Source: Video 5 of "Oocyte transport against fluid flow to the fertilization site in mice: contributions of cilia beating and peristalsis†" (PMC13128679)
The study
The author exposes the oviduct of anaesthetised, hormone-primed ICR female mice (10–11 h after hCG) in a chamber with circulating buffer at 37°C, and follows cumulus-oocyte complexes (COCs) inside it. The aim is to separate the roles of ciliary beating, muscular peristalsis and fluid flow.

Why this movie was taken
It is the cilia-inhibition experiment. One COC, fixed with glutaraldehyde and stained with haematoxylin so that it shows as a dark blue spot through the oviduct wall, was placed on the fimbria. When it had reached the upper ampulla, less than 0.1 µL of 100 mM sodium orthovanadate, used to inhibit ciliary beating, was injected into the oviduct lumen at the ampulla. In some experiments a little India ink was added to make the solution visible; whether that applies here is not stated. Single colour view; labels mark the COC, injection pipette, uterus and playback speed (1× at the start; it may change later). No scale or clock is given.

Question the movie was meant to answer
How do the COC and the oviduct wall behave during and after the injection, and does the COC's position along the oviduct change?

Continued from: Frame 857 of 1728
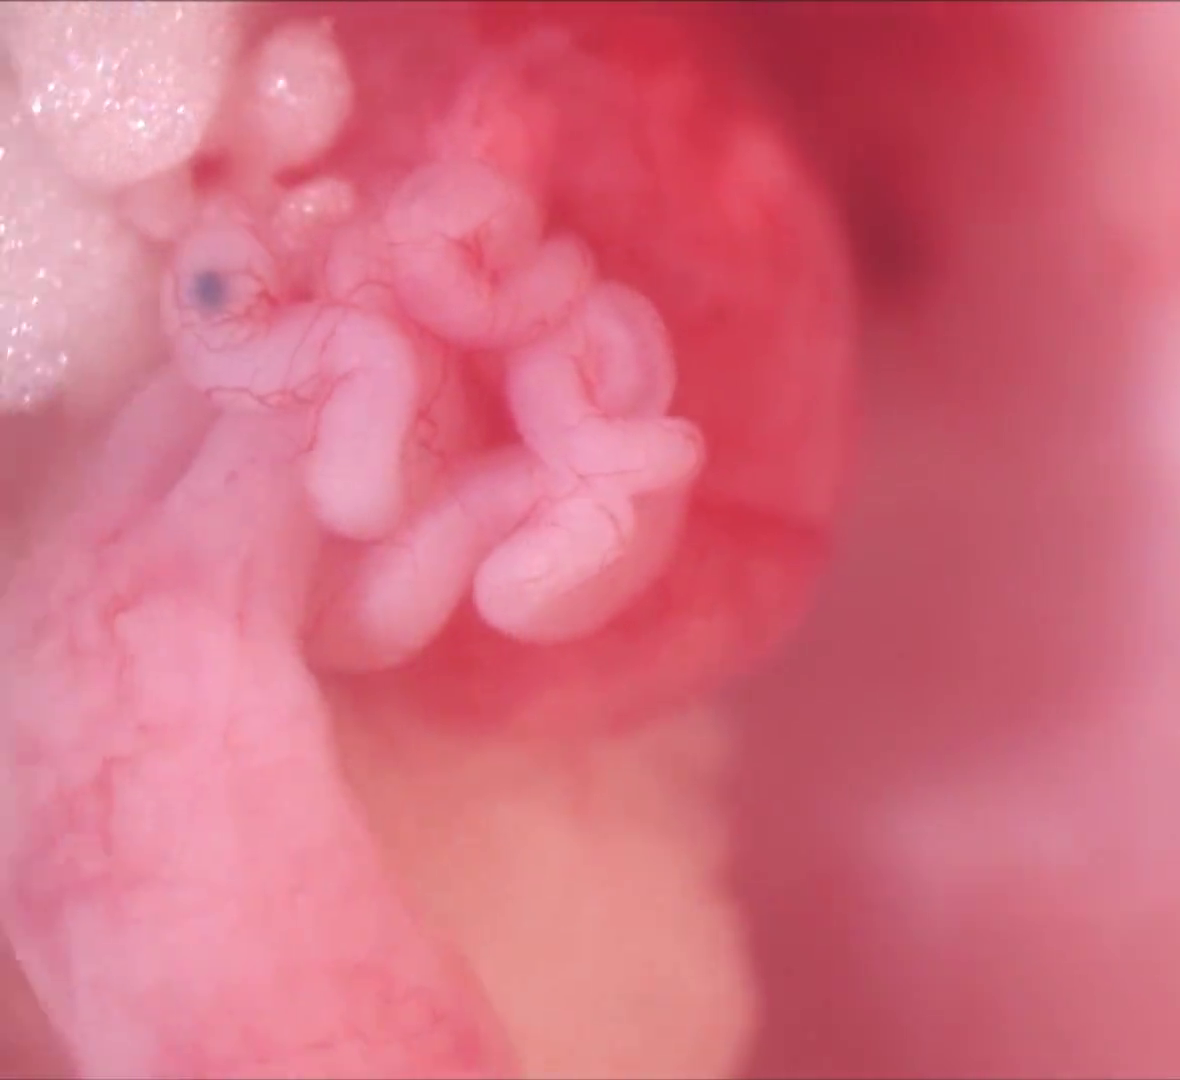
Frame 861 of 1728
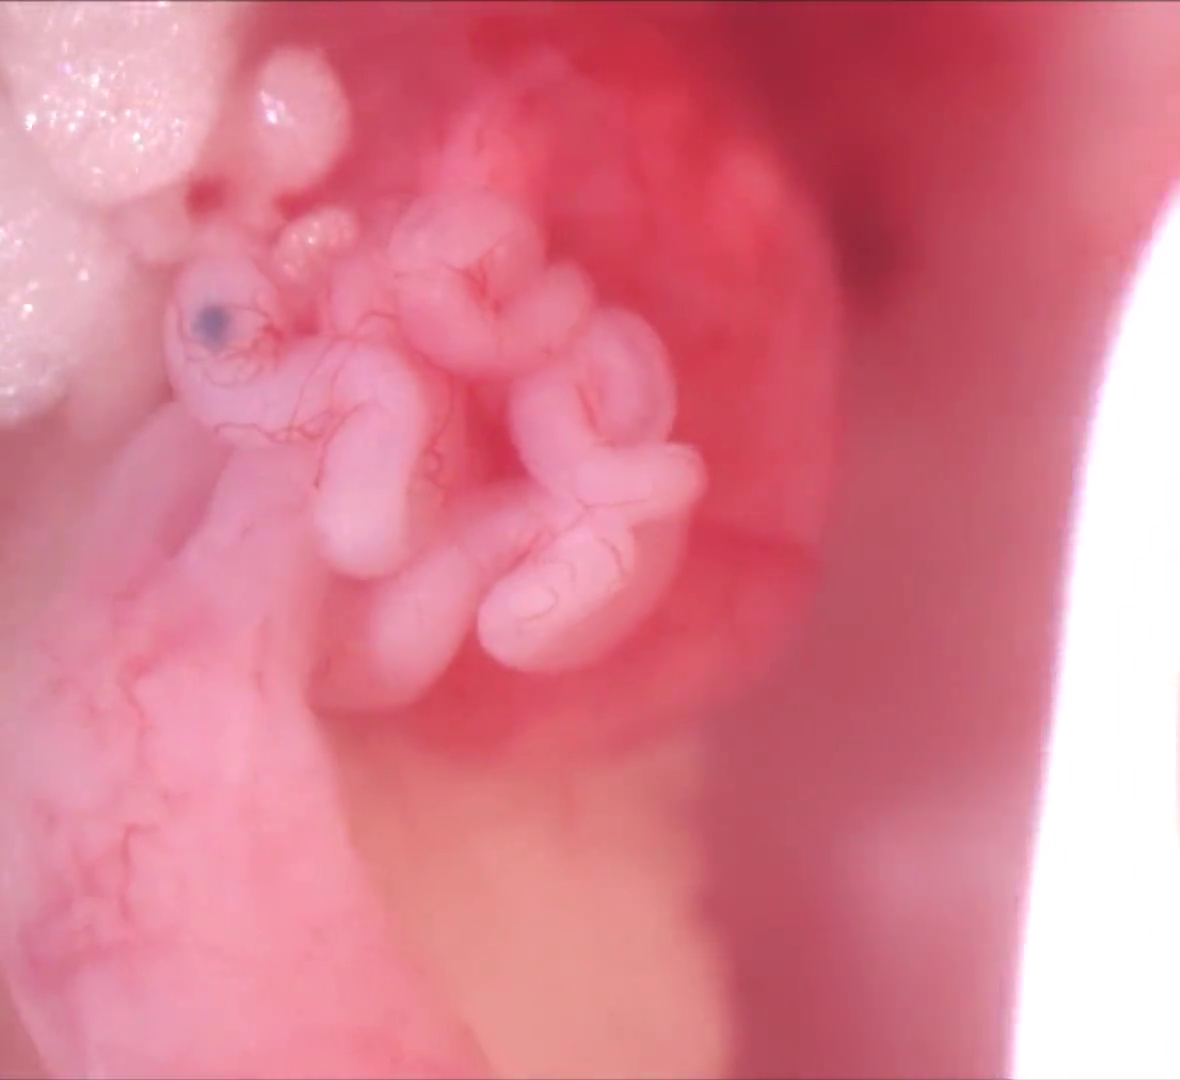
The oviduct shows no transport or contraction over these few frames. The COC stays in the rounded loop of the upper ampulla, beside the same knot of surface vessels. The ampullary loop and its hanging limb shift together with the isthmic coils and uterine horn, and no segment narrows or shortens. The neighbouring fat and membrane move by slightly different amounts, which fits tilt or a change of view in soft, tethered tissue, not a peristaltic wave. The vessels look crisper, probably because the wall has come into better focus rather than because blood flow has increased.

The COC's fixed position is still compatible with cilia stalled by vanadate, but the interval is too brief to add evidence: even a slow, normally working ampulla might show no measurable advance. The saturated area that enters beside the tissue lies outside the oviduct and says nothing about where the inhibitor has spread.

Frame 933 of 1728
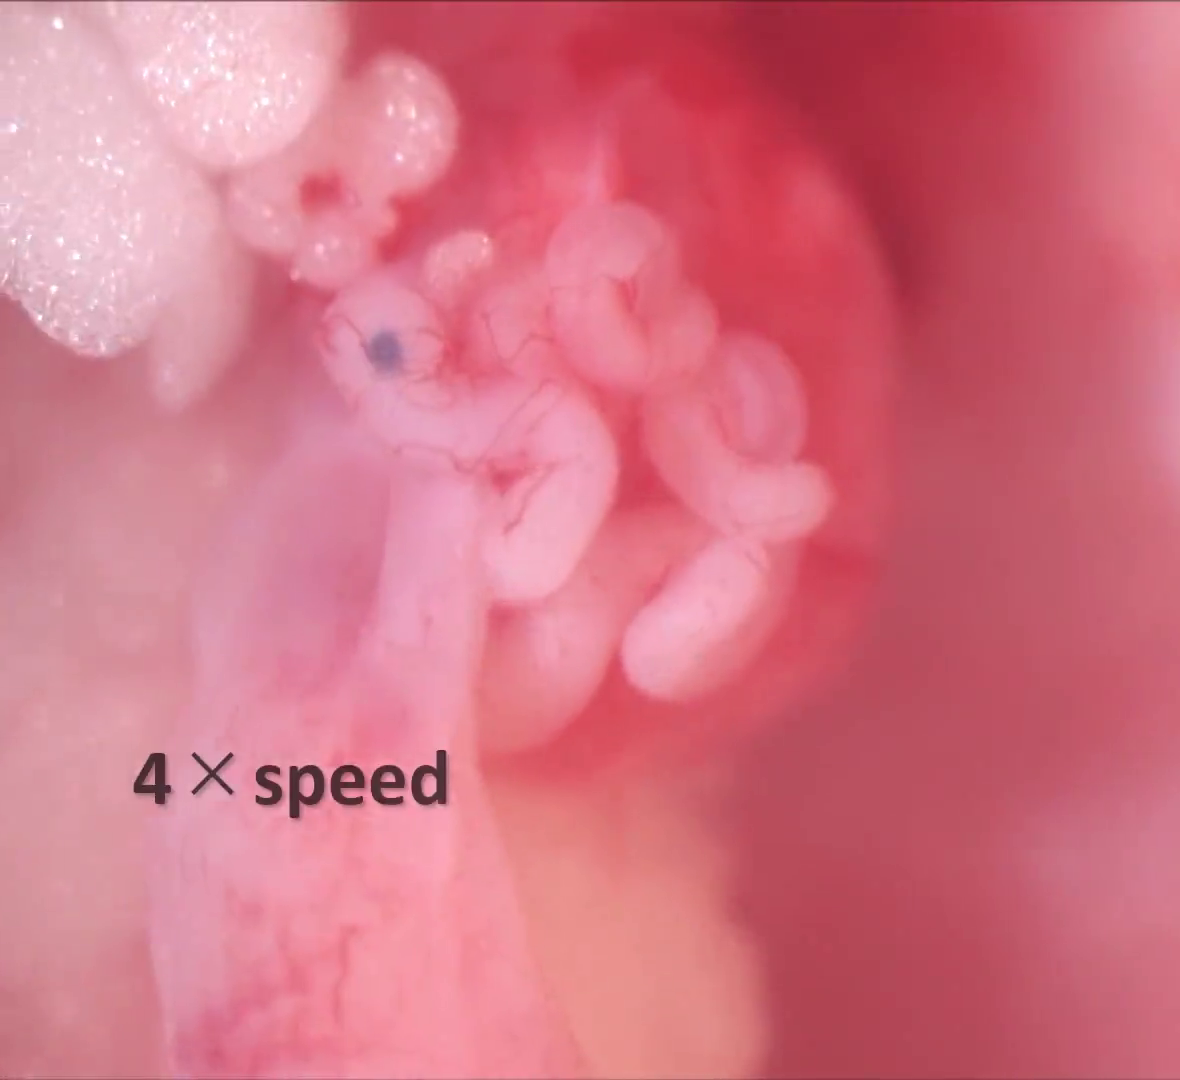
The uterine horn finishes swinging back upright, and the lower ampulla folds into its bent shape as it does so; the upper ampullary loop still holds the COC. The bend rounds outward, its hanging limb turns back toward the horn, and the vessels on its inner side gather in the reopened angle. Because this follows the return of the horn step by step, roll and slackening of the mesosalpinx explain much of it. Smooth-muscle shortening probably adds to it, as the limb still changes once the horn is nearly upright, but the two cannot be separated here. The isthmic coils keep their calibre, and no narrow ring travels along the tube.

Vessels on the ovarian side of the COC's loop come into view again as the loop turns. The COC keeps nearly the same place among the loop's vessels and does not pass into the next limb. Wall motion without advance remains consistent with vanadate-stalled cilia, though adhesion is not excluded.

Playback is marked 4× at the end of the interval, so each frame now covers about four times as much real time.

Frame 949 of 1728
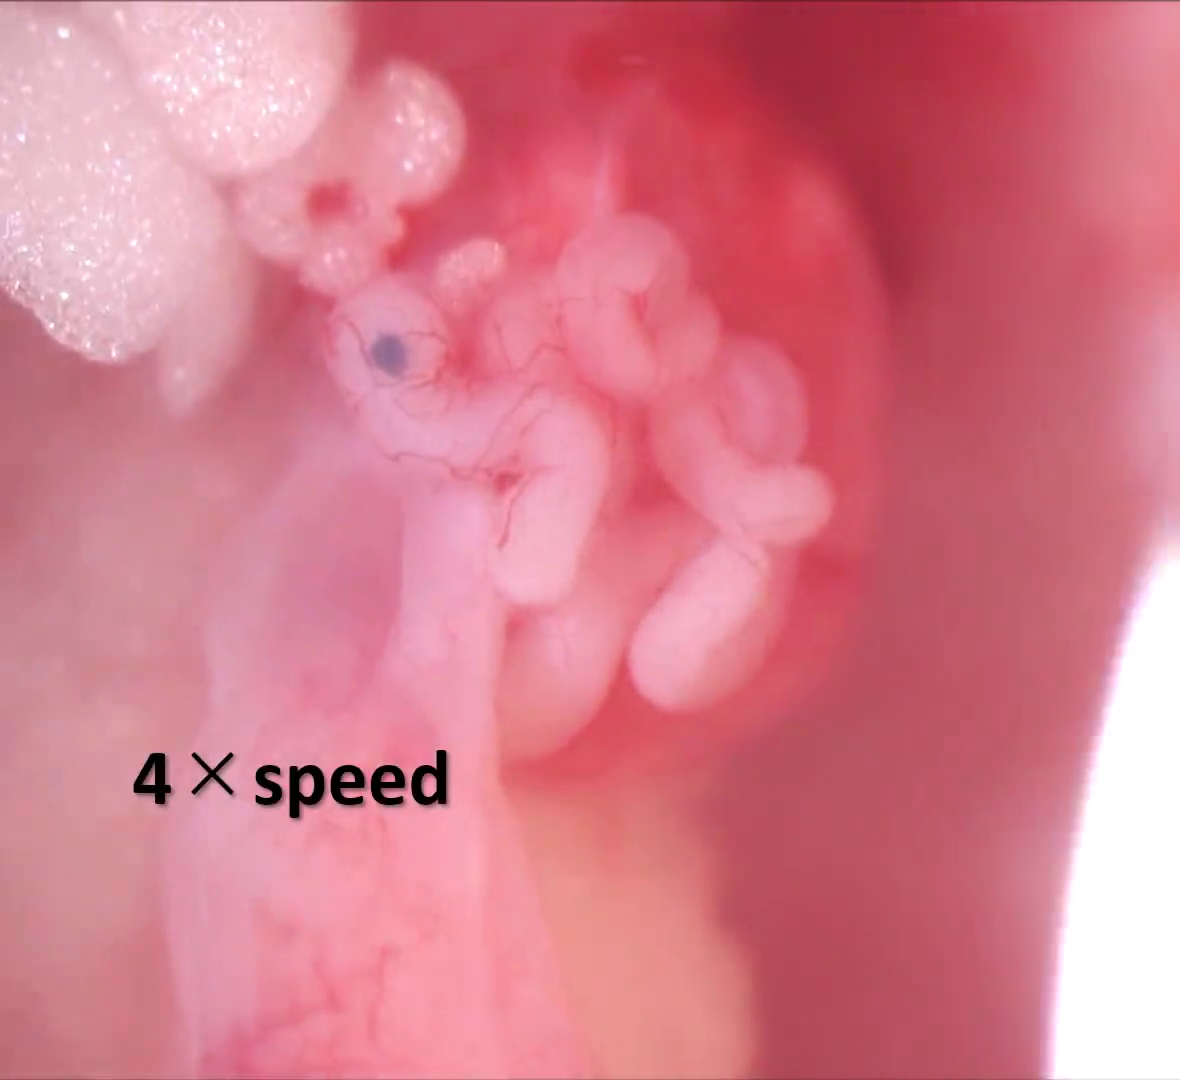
The lower ampulla is easing out of its last bend, and the upper ampullary loop still holds the COC. The outward bulge flattens and the hanging limb becomes straighter and slimmer while the isthmic coils keep their calibre, so this local change goes beyond the small shift of the tissue. Smooth muscle relaxing along the bend while circular fibres tighten around the limb could produce it, although a slight roll of the tube could also make the limb look thinner. No constriction travels along the tube toward the isthmus.

The coil, horn and fat also sway together by small amounts and partly return, probably from the animal's breathing or gentle disturbance of the chamber. The COC moves with its loop and keeps its place beside the same vessels. Bending and unbending of the wall therefore still gives no visible advance. That fits stalled cilia, but without resolved beating or an untreated comparison, adhesion remains possible.

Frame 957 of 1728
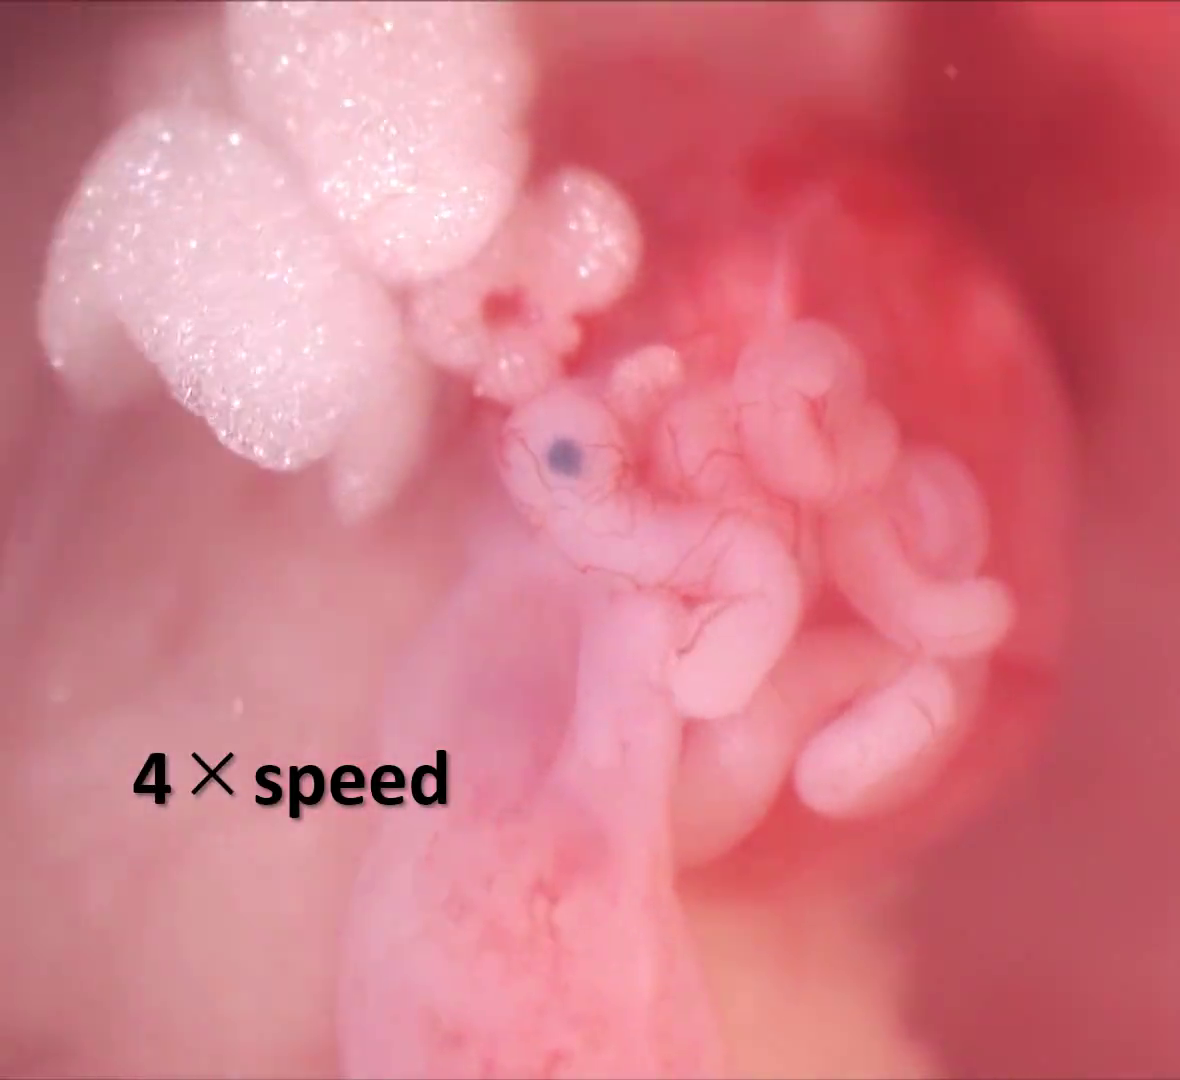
The lower ampulla folds outward again soon after straightening, while the upper ampullary loop keeps hold of the COC. The bend becomes rounder, its hanging limb slants back toward the uterine horn, and the vessels in its inner angle change from a tight cluster to an open wedge. The isthmic coils keep their calibre. Repeated bending and unbending at this one site suggests rhythmic smooth-muscle shortening in the wall or mesosalpinx, without a constriction travelling toward the isthmus.

The oviduct, horn and fat are also displaced together, probably by handling or recentring, and a slight tilt of the downstream loop suggests some roll. Because the limb's slimmer outline reversed during this shift, the circular-fibre tightening I suggested earlier is less certain.

The COC stays beside the same vessels near the loop's centre, so this wall movement again gives it no visible advance. That fits vanadate-stalled cilia, but adhesion remains possible.

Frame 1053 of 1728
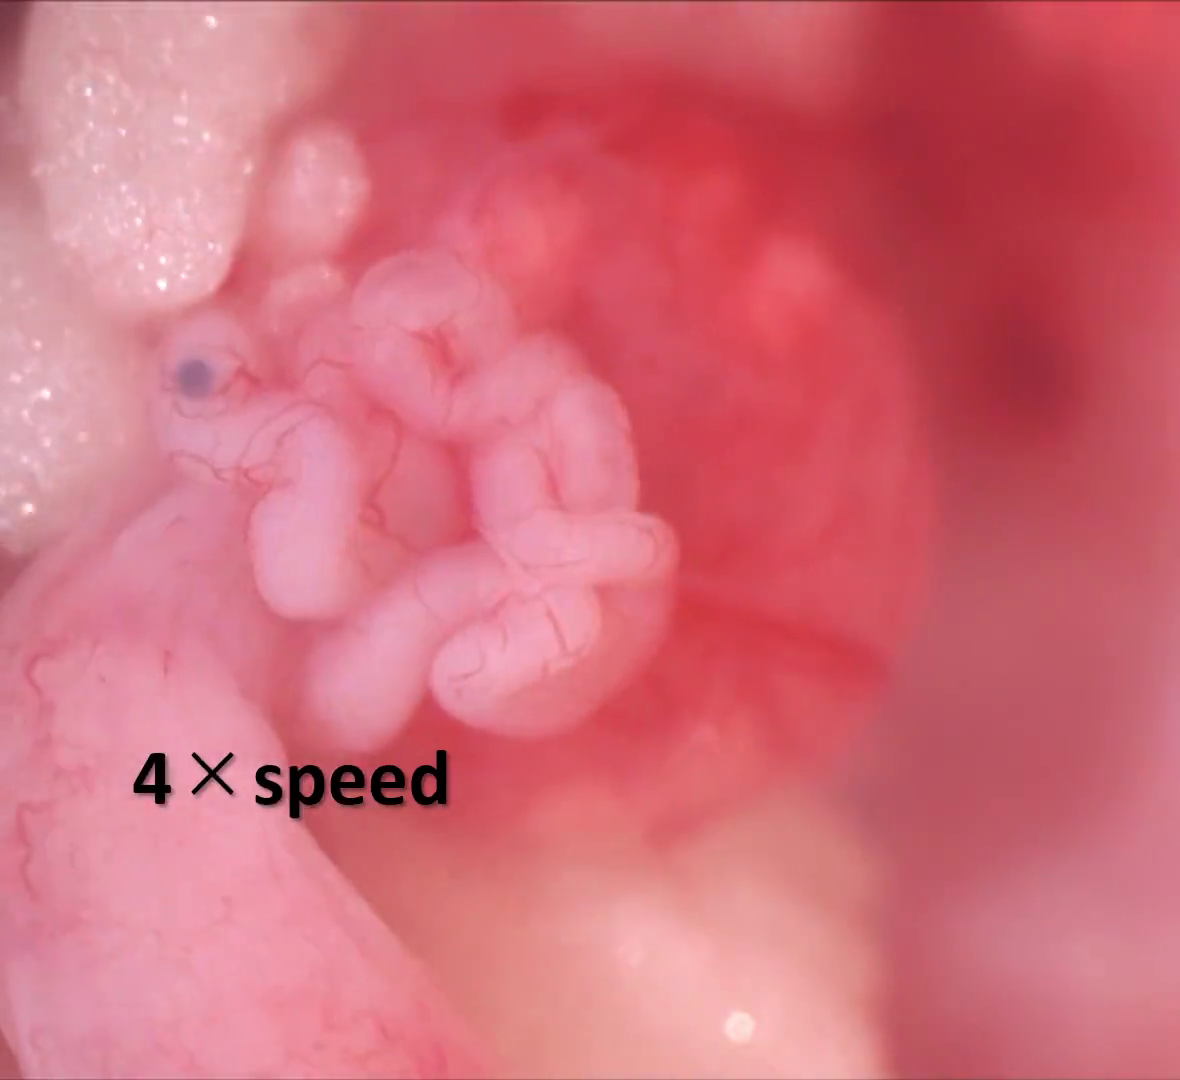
The lower ampulla keeps up its bending cycle, while the COC stays in the upper ampullary loop. Its inner angle opens and closes several times with the uterine horn upright, at roughly 20-frame spacing. At the marked 4× speed this matches the cycle seen at real speed soon after the injection. The steady timing strengthens the case for rhythmic smooth-muscle shortening and relaxation in the wall or mesosalpinx. The isthmic coils keep their calibre, and no constriction travels toward them.

From about frame 1039 the horn swings quickly into the oblique posture seen before, and the downstream coils spread into view. The frames pass smoothly from one pose to the other with no instrument in sight, so this is a real movement of the tissue, perhaps a myometrial contraction or a movement of the animal. The limb's longer, straighter look during the swing cannot be assigned to its own muscle.

The COC now appears nearer the loop's outer edge, as rotation of the loop could produce, but it remains upstream of the bend. Its retention through several cycles shows that this wall movement alone is not advancing it, consistent with vanadate-stalled cilia or with adhesion.

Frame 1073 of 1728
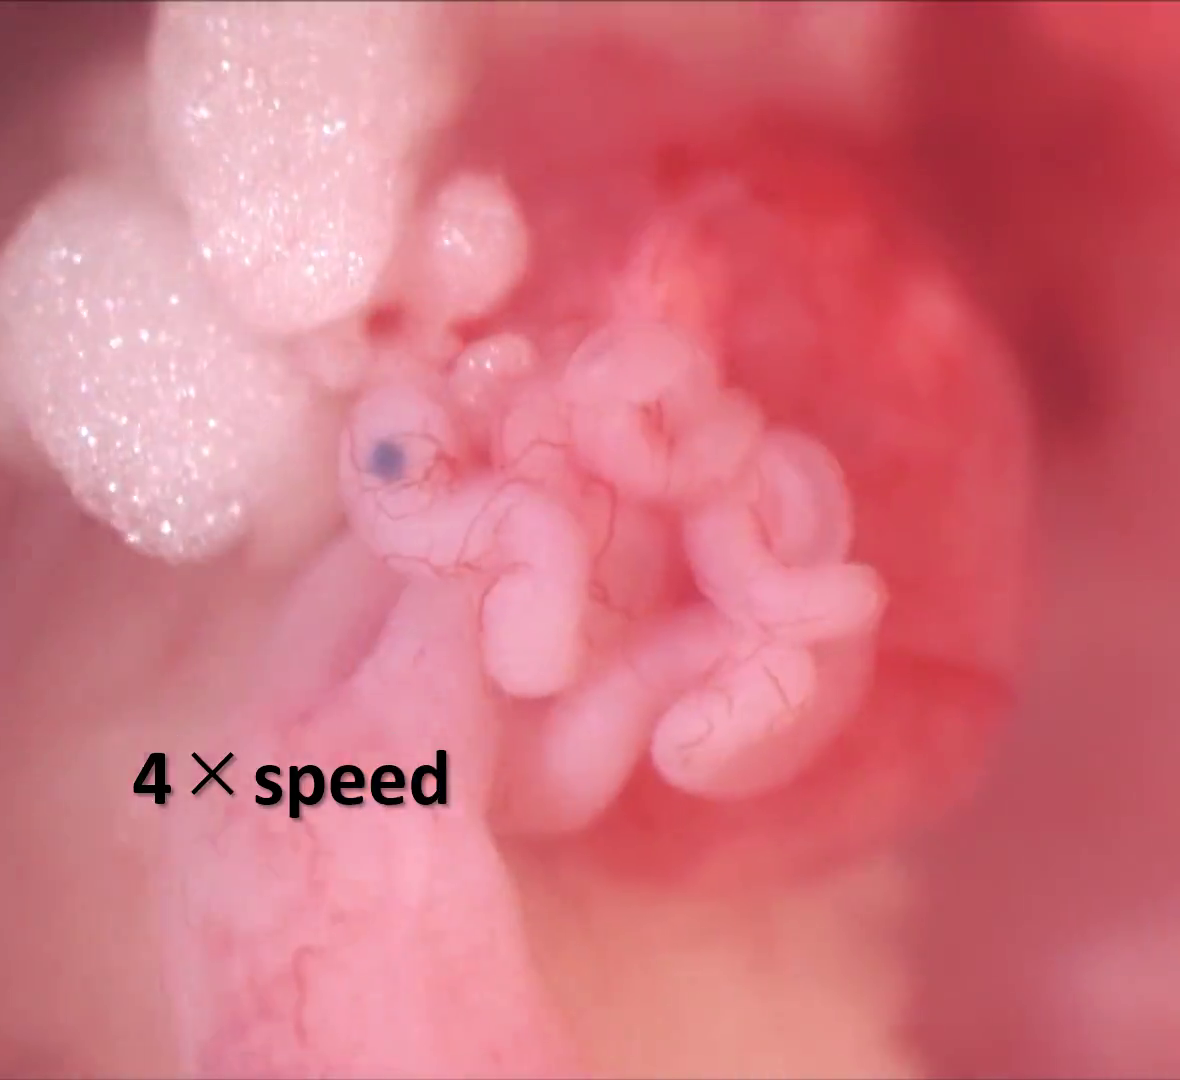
The uterine horn holds its oblique posture briefly and then swings back, carrying the oviduct with it, while the upper ampullary loop still holds the COC. After a quiet phase with only slight sway, the coil, ovary, fat and horn return together from about frame 1063. An isthmic loop opens into a clearer ring because it is seen from a new angle. This retraces the earlier outward swing, as relaxation of the uterus or the animal settling would, and no instrument is visible. The lower ampulla's hanging limb keeps its bend and looks only slightly slimmer, which tilt could explain. No constriction travels along the tube.

The COC sharpens as the loop comes into focus and stays beside the same vessels, slightly farther from the loop's outer edge. That small return suggests that rotation of the loop, rather than travel along the lumen, had shifted its apparent position.

The COC is not displaced toward the lower ampulla, but moving the whole organ may exert little force along the lumen. Its staying in place therefore fits stalled cilia without showing whether the mucosal folds grip it.

